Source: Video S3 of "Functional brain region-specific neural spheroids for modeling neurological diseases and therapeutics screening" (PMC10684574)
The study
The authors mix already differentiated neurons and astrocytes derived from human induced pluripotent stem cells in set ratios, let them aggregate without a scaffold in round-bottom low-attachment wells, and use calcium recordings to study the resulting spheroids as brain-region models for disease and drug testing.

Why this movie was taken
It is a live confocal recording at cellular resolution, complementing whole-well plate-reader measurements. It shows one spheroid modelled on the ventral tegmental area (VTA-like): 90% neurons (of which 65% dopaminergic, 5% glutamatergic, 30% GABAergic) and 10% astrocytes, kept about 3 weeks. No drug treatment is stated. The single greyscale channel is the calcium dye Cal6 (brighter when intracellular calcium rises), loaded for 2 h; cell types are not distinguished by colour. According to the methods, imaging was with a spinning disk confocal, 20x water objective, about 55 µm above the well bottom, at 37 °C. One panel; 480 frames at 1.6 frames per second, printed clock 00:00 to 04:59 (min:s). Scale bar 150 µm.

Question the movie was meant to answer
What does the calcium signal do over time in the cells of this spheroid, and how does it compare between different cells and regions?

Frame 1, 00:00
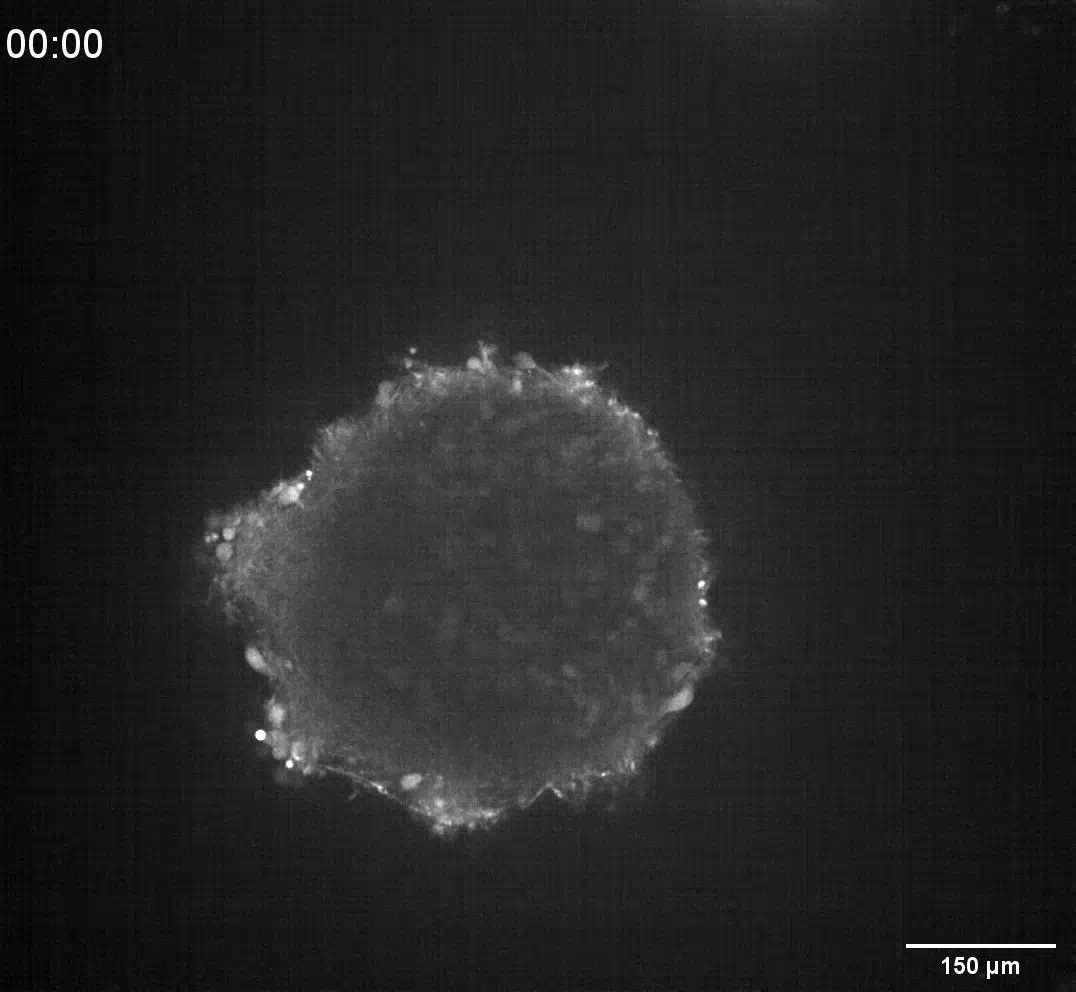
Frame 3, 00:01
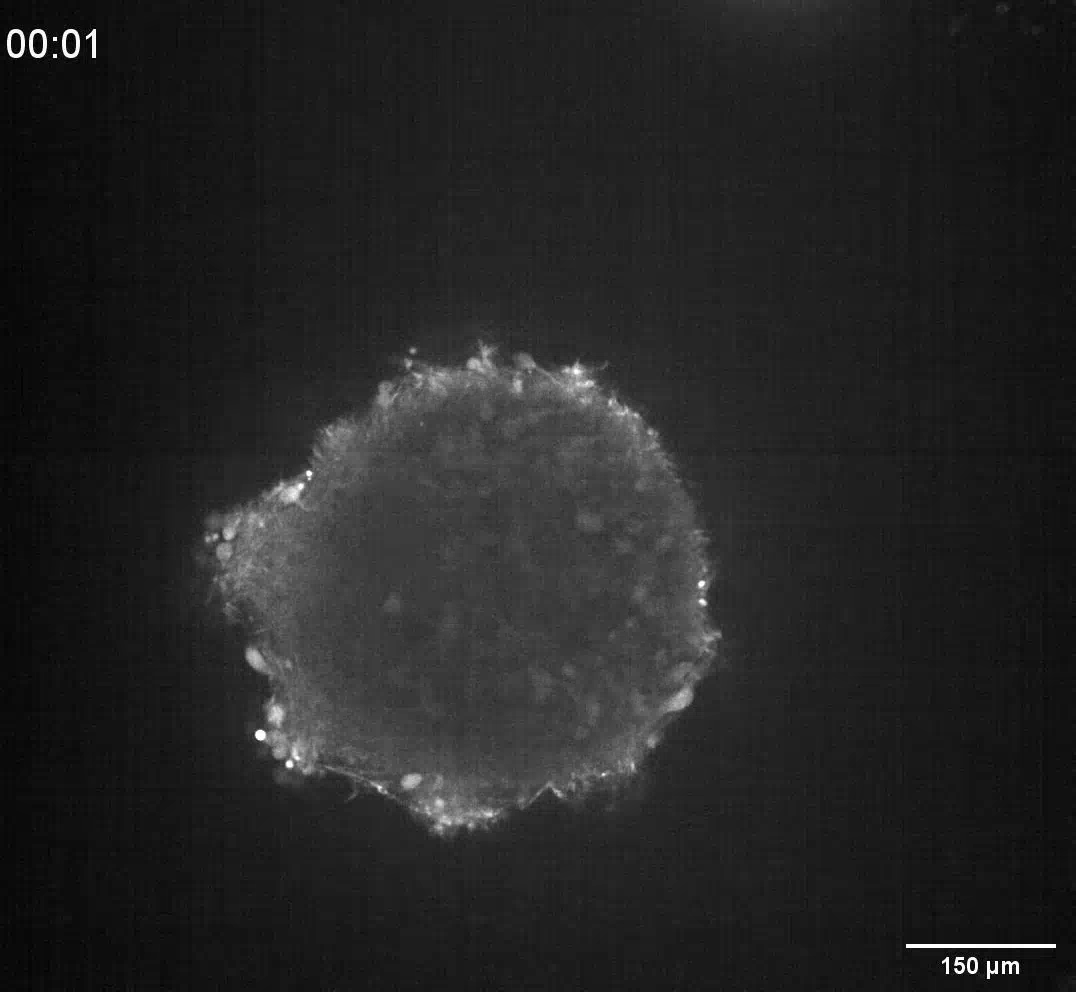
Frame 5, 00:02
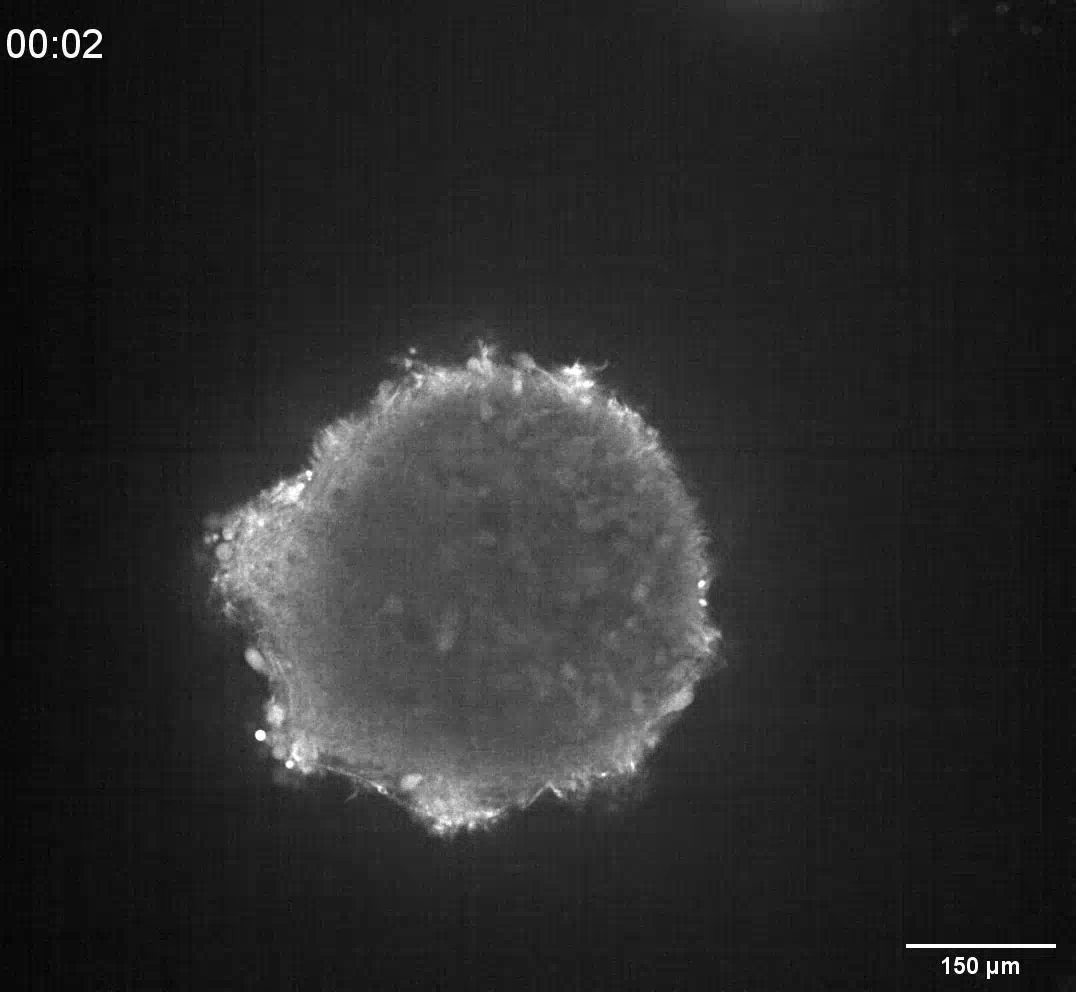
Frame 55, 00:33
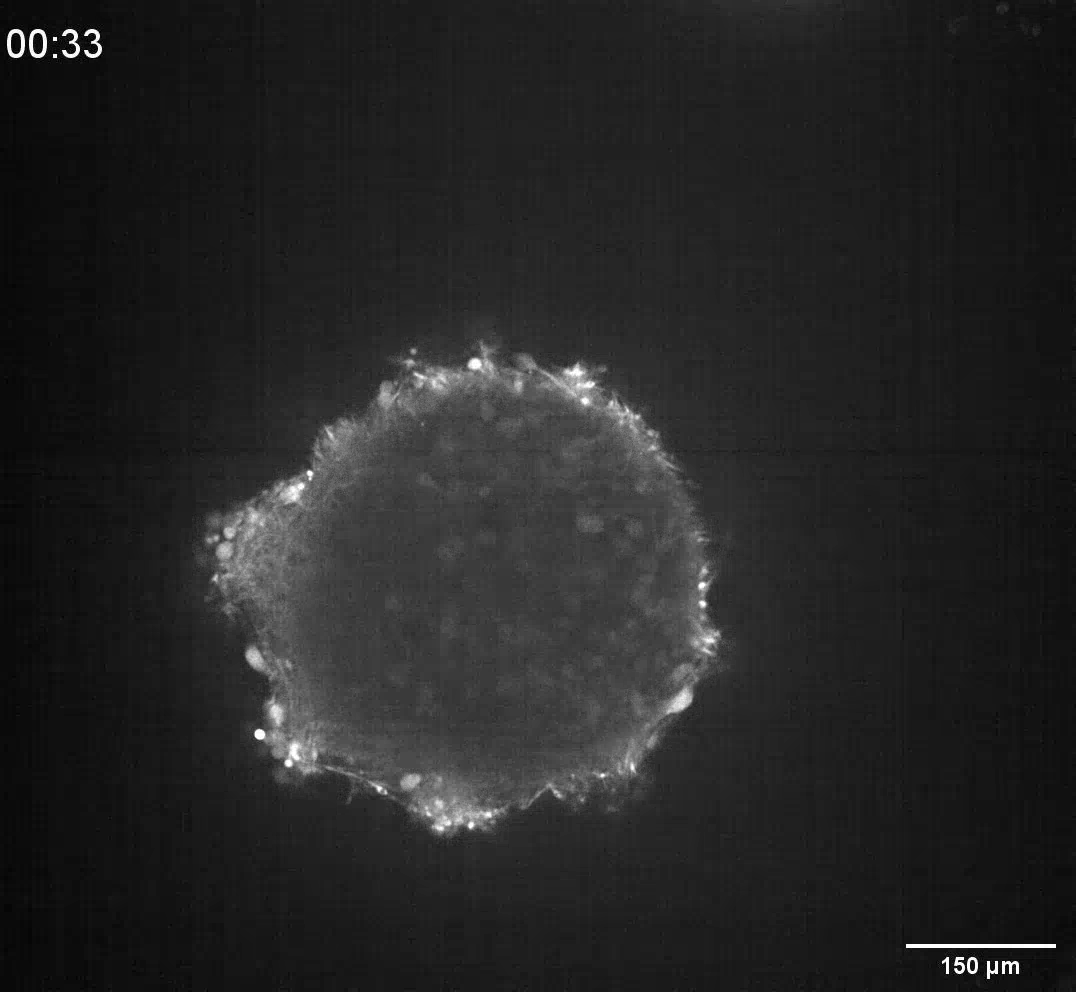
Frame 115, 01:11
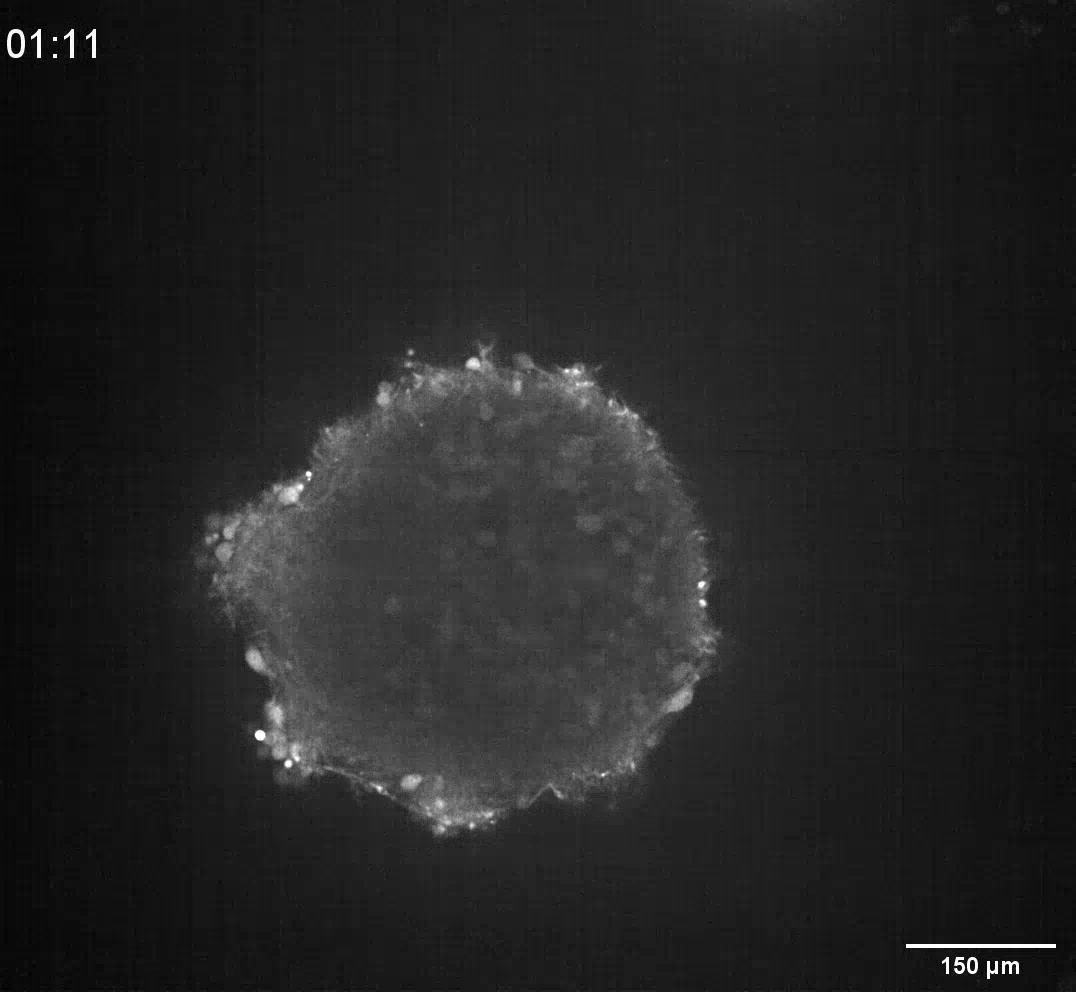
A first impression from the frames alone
A soma that cycles between bursts and drops out when the network fires. Seen: the soma loses contrast at all five burst onsets. It then gives separate transients every 6-10 s through most of each recovery (for example near 00:36, 01:45, 03:00, 04:11). Its surroundings hardly change then, so these transients are real and the cell is loaded and responsive. Inference: it may be a rhythmically firing neuron that is inhibited, or driven into depolarisation block, by network activity. Autonomous slow pacing is known for midbrain dopaminergic neurons, but transients 6-10 s apart are slower than single pacemaker spikes and would have to be bursts or store release. An astrocyte is not excluded. The background describes no cell in antiphase with the network.

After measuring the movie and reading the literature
One cell stops pulsing whenever the network fires
In one lab-grown ball of human neurons whose cells mostly light up together, a single deep cell gave regular calcium pulses every 5-9 seconds between the shared bursts and stopped pulsing for about 16-25 seconds after each of the four burst starts that could be followed; why it stops was not tested.

What cannot be answered comes first: the cause was not tested. There is no drug, cell marker or electrical recording here, and no second VTA-like calcium movie. The finding is one cell in one spheroid.

Most cells share long calcium bursts: 206 of 229 bright spots correlate above 0.4 with their surroundings after correction. One deep soma on the right flank differs. After removing a slow 2.4-degree rotation, it shows 34 pulses confined to one cell body. Thirty intervals are short, 5.0-9.4 s, with a coefficient of variation of 0.17. Contrast drops at 5 of 5 burst onsets. At the 4 that can be followed, pulses stop for 15.6-25 s. At the 3 with pulses on both sides, the gaps are the three longest in the movie (shuffle p=0.008, post hoc). Silence is not complete: 7 of 34 peaks occur late in the plateaus.

The first reader's refutation test was masking. Raw soma light does rise in bursts, by 11 grey levels, and raw correlation with the network is +0.72, so masking explains part of the lost contrast. But the ring rises 23, the least responsive dark spots 16-17, and no other interior spot rises as little as the soma. Corrected at the level those spots suggest, calcium falls to its interburst trough, not below. With a coefficient of 0.5 it is flat and below that it rises. The loss of pulses is less dependent on this choice: fast fluctuations fall three- to fourfold without saturation, and small pulses are resolved later in the same plateaus.

The fall at onset resembles the decay after an ordinary pulse, so stopping is enough. Low calcium argues against depolarisation block without excluding it. Network inhibition is my preferred but inferred cause (45%); receptors able to do it work in this preparation or in related cells. An astrocyte remains possible. Cells in GABA spheroids mostly pulse more slowly (medians 13.8-16.2 s), so rhythm does not identify the cell.

This is the only convincing interior case; eight negative rim spots are probably over-subtracted but not proven so. Other movies could not test it, and the PFC-like screen missed an injected control.

The parts of the source paper I opened show in-phase VTA-like maps and no such cell; a supplementary single-VTA heatmap stayed unopened. The nearest paper reports non-synchronized cells beside bursts in human organoid cultures. What remains new is a rhythmic cell whose pulses stop at each burst onset.

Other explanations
1. Optical masking by stray burst light, 4%. For: raw light rises 11 grey and this explains part of the lost contrast. Against: an additive veil cannot remove pulses; fast SD falls 3-4 fold without saturation and pulses of 5-11 grey are resolved late in the same plateaus.
2. Depolarisation block, 14%. For: would stop pulses during strong drive. Against: calcium should stay high (established knowledge) and corrected signal is at trough. Survives if the ring coefficient is below about 0.5; dark spots suggest about 0.7-0.75.
3. Astrocyte or store oscillator affected by the network, 20%. For: 10% astrocytes, slow pulses, large soma. Against: silence begins within a few frames of onset. Not excluded.
4. Ionic, metabolic or intrinsic after-effects of the burst, or a mixture, 12%. Not tested.
5. Independent slow cycling that happens to alternate, 3%. Against: 3 of 3 bracketed onsets lie in the 3 longest intervals, p=0.008 (post hoc).
6. Movement or defocus, 2%. Against: registration keeps the result and neighbours differ.

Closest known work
PMC6739638 (opened), nearest: human organoid-derived cultures with synchronized bursts and non-synchronized cells, sensitive to GABA and bicuculline. Same: cells outside the common burst. Left as new here: a rhythmic cell whose pulses stop after each burst onset; I did not see that in the passages read.
PMC10684574 (source, opened): same preparation; reports synchrony.
PMC9896582 (opened): cultured mouse midbrain low-rate pacemaking neurons (about 2.9 Hz) inhibited through D2 receptors. Differs: far faster spikes, drug-evoked, not shown burst-locked.
PMC8763242 (opened): review of interneurons in early activity; nothing on burst-silenced cells in the passages found.
PMC13733853 (opened): population pacemaking under glutamate block; not single-cell.
PMC5823956 (abstract only): out-of-focus contamination of ROI traces.
That some neurons are inhibited during population events is general knowledge from memory, not checked in a paper; searches 26-33 gave no direct match.

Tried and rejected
Masking as the whole explanation: rejected. Drift: a 2.4-degree rotation, corrected; residual of 1-2 px at some edges, near zero at the soma.
Second antiphase cell: 206 of 229 blobs correlate above +0.4 and 9 below -0.4 after fixed 0.8 subtraction. The target is the only interior one. The other eight are bright rim cells whose raw light rises in bursts; four contain saturated pixels and four do not, and one (473,363) rises slowly. Over-subtraction at the bright rim is the likely cause but is not proven, so rim antiphase cells are not excluded.
Interior screen: target 0.55 of ring rise (a second detection at 0.57 is the same soma), next distinct spots 0.78 and up.
Partner cells: best absolute correlation 0.32 with lags over 229 blobs; none convincing.
Other cells are not all locked either: several interior cells show their own events between bursts, and (620,547) fluctuates between bursts but also rises in them.
PFC-like screen: first negatives were saturated cells; the refined screen missed its injected control, so its null does not count.
GABA spheroids: median pulse interval 13.8-16.2 s, only the fastest cells near 8-9 s or less, so the 6.8 s rhythm does not identify the cell as GABAergic and mildly speaks against it.

